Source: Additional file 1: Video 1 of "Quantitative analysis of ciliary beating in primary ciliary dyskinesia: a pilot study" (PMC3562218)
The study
The authors brush ciliated cells from the nose (inferior turbinate) of patients with chronic airway infections and suspected primary ciliary dyskinesia, film the cilia at high speed, and compare scoring by eye with measurements of the beat, such as frequency, angle and distance travelled by the tip.

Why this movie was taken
It is an example of the recordings used for the analysis. Living, unstained cells in medium at 37°C were viewed with an inverted microscope and a 100x oil objective; there is no fluorescent marker, only greyscale contrast. Single panel, no labels, clock or scale bar. The methods give 355 frames per second, 1,800 frames per movie and 0.13 µm per pixel (field about 33 by 25 µm). The patient's number, genotype and diagnosis are not given.

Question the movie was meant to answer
How do the cilia along the epithelial edge move, and what is their beat pattern through successive cycles?

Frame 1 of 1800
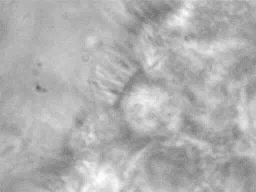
Multiciliated cells from the nasal lining normally clear mucus by beating their cilia together. Each motile cilium is built on an axoneme, typically nine doublet microtubules around a central pair, anchored by a basal body in the apical cytoplasm. ATP-driven dynein arms slide neighbouring doublets, and the axoneme's links and anchorage turn that sliding into bending: a fast, extended effective stroke, then a slower, curved recovery stroke. In primary ciliary dyskinesia, mutations affecting dynein arms, radial spokes, the central pair or their assembly can leave cilia still, stiff, circling or beating at an abnormal rate. The recording therefore tests sweep and bending as well as frequency.

Here one cell at the edge of the brushed strip carries a side-on tuft of cilia, roughly parallel and fairly straight, reaching about 4–5 µm into the medium. They rise from a dense apical band about 6 µm wide, probably the basal bodies and surrounding cytoskeleton. The pale rounded region beneath may be the nucleus or swollen cytoplasm; unstained contrast cannot decide. The neighbouring surface toward the lower edge shows no distinct cilia, through cell type, loss or focus. The similar alignment suggests a shared beating plane, but one instant cannot distinguish active beating from a stiff or immotile tuft.

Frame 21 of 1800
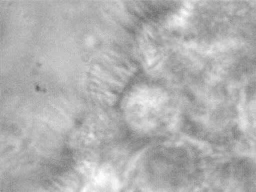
The tuft changes only slightly over this interval, with the changes concentrated in the distal halves of its cilia. The apical band stays put while a broad lower-side bundle opens into several separate shafts and the tips fill out a more even fringe, its edge only about 0.5 µm farther into the medium. Fixed bases with shifting tips fit bending along axonemes anchored by basal bodies, rather than drift of the whole cell. Dynein-driven sliding is the probable cause, though passive flexing in moving fluid could also do this, and early compression blurs fine shafts, so some apparent lengthening may be recovered detail.

No broad sweep or clear reversal appears. That could be a slow phase of a normal beat or a stiff, low-amplitude one. At the camera's 355 frames per second the interval would last about 56 ms, roughly half a beat at a healthy 10 Hz, so the movement looks slow or small already, but one short interval cannot separate the two.

Fine parallel streaks now show beside the neighbouring surface toward the lower edge, so my earlier impression of no distinct cilia there was probably wrong.

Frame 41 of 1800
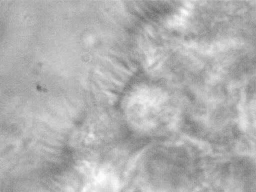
The tuft is now leaning slightly, as expected if its axonemes are slowly bending in a shared plane. The shafts first stand fairly straight out from the surface, then gradually tilt toward the cell above. By the end, those at the lower side of the tuft are visibly more oblique, while those at the upper side have shifted about 0.5 µm toward that cell; the apical band and cell body stay put.

Small particles in the medium nearby barely move. That weakens the idea of passive flexing in a current and favours dynein-driven bending, although the particles may be stuck or outside the flow.

The lean is small and has not reversed. If the file keeps the full recording's duration, this interval is about 56 ms, around half a cycle of a healthy 10 Hz beat, when a wide sweep should show. If not, this may be only part of one stroke.

Distinct parallel shafts at the neighbouring surface toward the lower edge confirm that it is ciliated. They are moving too: one of them travels about 0.5 µm toward the tuft while its base stays fixed, so this cell's axonemes are probably bending actively as well.

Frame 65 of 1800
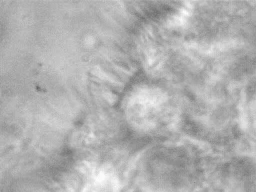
The cilia now reverse, which makes this the first visible back-and-forth of a beat. The upper-side shafts, having leaned toward the cell above, swing back by about 0.5 µm. The lower-side shafts continue their lean early in the interval and look longest and clearest then, before they lose definition while cilia in the middle gather into broader bundles. By the end, a thin curved line runs along the tip edge and back toward the lower side, probably distal shafts hooking over, although a cilium in another focal plane could look the same.

The apical band remains fixed, so the bending is still confined to the shafts. Uneven dynein-driven sliding along the axonemes, or cilia tilting out of the focal plane, could make some fade while others stay sharp. On the lower neighbour the shafts reach their farthest point toward the tuft soon after the start, then swing back and blur. Two cells reversing from fixed bases is easier to explain by active bending than by passive flexing.

If the file keeps real duration, about 180 ms have passed since the start, nearly two cycles at 10 Hz, yet this looks like the first reversal. That would favour a slow beat for these cilia; if playback is slowed, the true rate is higher.

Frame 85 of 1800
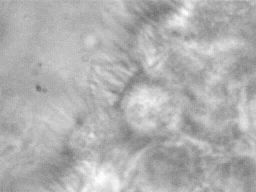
The tuft's cilia are rearranging again as the beat carries on. The broad bundles in the middle persist at first, then loosen late in the interval into narrower, more evenly spaced shafts, several of them gently curved near their tips. Neighbouring axonemes have probably shifted slightly out of phase, or out of line with one another, so shafts that overlapped now show separately. A small rotation through the focal plane would give the same picture.

The thin curved line along the tip edge weakens and breaks up over the same period, and the fringe draws in by about 0.5 µm. If the line was hooked distal shafts, they have relaxed; if it was a cilium at another depth, it has left focus. The apical band stays fixed.

Shafts on both neighbouring surfaces also look more distinct by the end, so part of the change may be focus. The lower neighbour's shafts had already swung toward the tuft and back, and now start toward it again, which puts one beat there at roughly 80 frames. At the camera rate that is about 4–5 Hz, slow for nasal cilia at 37°C, though the file's timing is not certain.

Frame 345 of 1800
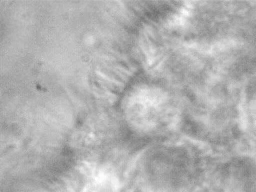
The tuft has kept beating through several more cycles, so this is its settled state rather than a passing phase. The shafts alternate between clear, slightly oblique bundles and blurrier arrangements, particularly on the lower side. The tips stay within about 1 µm of their usual reach, but some lower-side shafts swing about 2 µm along the edge and back, so reach alone understates the stroke. The apical band does not move. The curved line at the tip edge also comes and goes, so its weakening in my last note was probably part of this recurring motion rather than a lasting relaxation.

Fixed bases and repeated shaft bending fit axonemes whose dyneins still slide doublets. A beat directed partly toward the viewer would still hide some of its sweep.

On the lower neighbour the shafts have swung toward the tuft about every 80 frames, most sharply seen around frames 271–289. That is about 4.4 Hz at the camera rate.

A dark particle beyond the tips rocks by roughly 0.1 µm and returns each time, with no net travel. The beat probably moves the medium around it back and forth, but the particle seems held, perhaps in mucus. None of this identifies a PCD defect.

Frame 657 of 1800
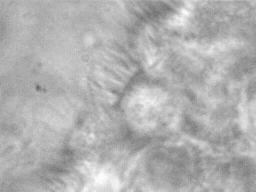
The tuft is still beating, and its axonemes keep returning to similar shapes. In the latest cycle the shafts gather into broad bundles with curved outer ends, draw into a more compact fringe, then straighten into narrower, nearly parallel cilia. The apical band stays fixed and tip reach changes by only about 1 µm. This recurrence strengthens the case for dynein-driven bending over passive flexing, although a beat partly toward the viewer could still hide its amplitude.

Curved shafts on the lower neighbouring cell come into view while the tuft is hooked, then fade. They reach their tuftward limit about every 79 frames, with eight such swings so far, so that cell is beating steadily at about 4.5 Hz if the file keeps the camera rate. That is slow for nasal cilia at 37°C.

The tuft has no single period. Its lower-side tips return after roughly 65–90 frames, but shafts on its upper side return after about 60. Cilia on one cell therefore seem to beat at different rates, which would explain why its shapes repeat only loosely.

The dark particle beyond the tips still rocks with about the lower neighbour's period and stays in place, so net transport is not visible here.

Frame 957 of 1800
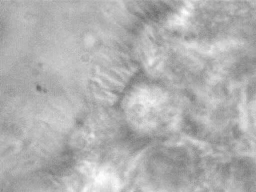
The tuft is still beating after many more cycles, so its axonemes have neither stalled nor built up a larger stroke. The shafts still alternate between broader bundles, a curved edge at the tips and narrower, slightly kinked cilia, while the apical band holds still and tip reach varies by only about 1 µm. ATP supply and dynein sliding are therefore probably steady.

One lower-side cilium, or a tight group, now shows its stroke clearly near the base. Since about frame 700 it has swung toward the lower neighbour and back every 47–48 frames, about 7.5 Hz at the camera rate. It covers about 1.2 µm at 1.6 µm above the apical band, roughly 40–50°, so this stroke is not grossly restricted; normal nasal cilia average about 56° (PMC10527713).

The lower neighbour still needs about 80 frames. Its shafts curve into view mid-cycle and then fade. The quick rhythm is therefore not simply half of the slow one: neighbouring cilia are keeping different rates.

The particles rock by about 0.1 µm with the slow beat, which argues against firm attachment to glass. They also show no free wandering or net travel, so they are probably held in mucus or another soft matrix.

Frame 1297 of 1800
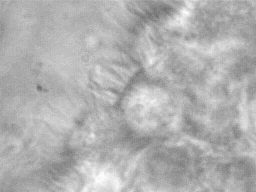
The tuft is still beating in the same repeating pattern, and its axonemes show no progressive change in bend. The apical band and the pale region beneath it look unchanged, so the cell is probably still supplying ATP and holding its basal bodies firmly.

Within this cycle, the lower-side cilia blur into a curved bundle, straighten into longer oblique shafts, then curve and gather again. A cleft repeatedly separates them from the cilia higher in the tuft. The two groups need not share a rate, so the cleft probably opens and closes as they move in and out of step, although overlapping rows at different depths could look similar.

The lower-side shaft that shows best near the base swings to its limit at about frames 1225 and 1270 and is returning toward it again at the end, a beat of about 45 frames, or 8 Hz at the camera rate. The lower neighbour's shafts sharpen only once here, around frames 1231–1243, in keeping with its slower beat of about 80 frames. Both readings of the rhythm therefore hold, for different cilia. Normal nasal samples at 37°C average about 14 Hz in one laboratory (PMC10527713) and 10 Hz in another study (PMC7545929), so even the quicker cilia look slow if the timing is right.

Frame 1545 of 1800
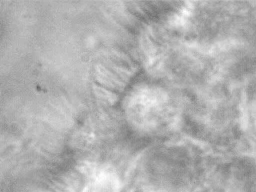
The lower neighbouring cell is beating too, and its cilia now give the clearest measure of a beat. Early in this cycle several curved shafts sharpen out of a faint fringe, fade within about 20 frames, and do not reappear before the cycle ends, because they come into clear view only near the tuftward limit of each swing. Nineteen such swings since the start average about 80 frames, or 4.4 Hz at the camera rate, slow for nasal cilia at 37°C. The swing out and the return take about equal time at the level where the shafts can be followed, so no fast effective stroke stands out there.

The tuft does not share this rate throughout. Its best-seen lower-side shaft now reaches its limit at about frames 1480 and 1520, roughly 40 frames apart, so it beats almost twice as fast as the neighbour. The dark cleft and straight oblique shafts are shaped by both rhythms and repeat only imperfectly.

Part of the tuft's lower-side motion has nevertheless kept near the neighbour's slow rhythm, with a fairly steady phase until recently. Shared fluid could couple them, but this is only suggestive.

The apical band and stroke are unchanged, so neither fatigue nor recovery is evident.

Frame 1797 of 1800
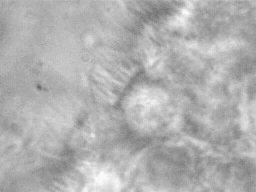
The tuft ends the recording still beating, with a back-and-forth bend in the shafts while the apical band stays fixed. In this last cycle the tips curl, the lower-side cilia straighten into long oblique shafts, and their outer parts then swing toward the lower neighbour before the fringe ends as narrow parallel cilia. This swing and return is probably alternating dynein-driven bending, and a tilted beat plane may hide part of its sweep.

The best-seen lower-side shaft reaches its limit at about frames 1738 and 1780, a beat of about 42 frames. It has quickened slightly from 47–48 frames mid-recording, or from about 7.5 to 8.4 Hz at the camera rate. The lower neighbour still takes about 80 frames, close to 4.4 Hz. The rates belong to different cilia, so no single frequency describes this edge.

The neighbour's shafts stay sharp as the tuft straightens and are indistinct during its second curl, as expected when one beats nearly twice as fast as the other. Steady beating excludes complete immotility here. Unequal rates among neighbouring cilia are a dyskinetic feature, but such dyskinesia also follows infection or brushing (PMC3934921), so it cannot establish PCD.

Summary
Multiciliated nasal cells move mucus with cilia whose dynein arms slide microtubule doublets, while links and basal bodies turn that sliding into bending. Here, one cell's tuft kept beating throughout, about 5 s if the file keeps the camera rate. Shafts move between all sampled images, which favours that timing without proving it. The apical band stayed fixed while the shafts leaned (frames 21–41), swung back and curved at the tips (by 65) and straightened again (by 85). Such shapes recurred to the end.

The cilia do not share one rate. On the lower neighbour, a shaft swung to and fro every 80 frames or so (about 4.4 Hz) for 22 beats. Near the base of the tuft's lower side, a shaft beat every 47–48 frames in mid-recording and every 42 at the end (about 7.5 to 8.4 Hz), while others there took roughly 65–90 and upper-side shafts about 55–60. Tip reach varied by only about 1 µm, but lower-side shafts swept about 2–3 µm along the edge. A particle in the medium rocked with the lower neighbour's beat but went nowhere. No cause for abnormal beating can be assigned.

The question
The movie answers this in large part. The cilia bend back and forth from fixed bases, roughly along the epithelial edge: they lean (21–41), reverse and curl (41–65), straighten (85), and finish as nearly parallel shafts after a swing toward the lower neighbour (1797). Complete immotility is excluded for the tuft and its lower neighbour. The lower-side stroke spans roughly 40–50°, near the normal mean of about 56° (PMC10527713), so it is not grossly restricted, although the beat plane may be tilted.

The beat is regular for single cilia but mixed between them, which is why whole-tuft shapes repeat only loosely. Rates of about 4–8 Hz at the camera rate lie below published means of about 10–14 Hz for normal nasal cilia (PMC7545929, PMC10527713). If the file's timing is altered, the absolute rates change but the differences between cilia do not. I could not separate effective from recovery strokes: the lower neighbour's two half-swings took about equal time where they could be followed. Asynchronous beating is dyskinetic, but infection and brushing also cause it (PMC3934921), so the movie cannot diagnose PCD.

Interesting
1. Cilia on one tuft beat at different rates. A cleft that repeatedly divides the lower-side cilia from the rest (1297) may open as groups fall in and out of step. Differences in dynein activity, cilium damage or mucus load could cause this. Confidence is high that rates differ along the edge and moderate within one cell, since a cilium from a neighbour could overlap. Tracking single cilia in the original camera file, with labelled cell borders, would test it.

2. The particle rocks by about 0.14 µm with the lower neighbour's slow beat, in steady phase, and drifts no more than the whole field. It is probably held in mucus that the cilia shake but do not carry. Confidence is high for the locking and low for the mucus. Adding tracer beads, before and after washing away mucus, would test whether fluid is moved.

3. The tuft's lower-side shaft quickens by roughly 10% while the lower neighbour's rate stays nearly constant. A local change in load is possible, or another cilium may have come into view. Confidence is low. Longer recordings with focus held would separate these.

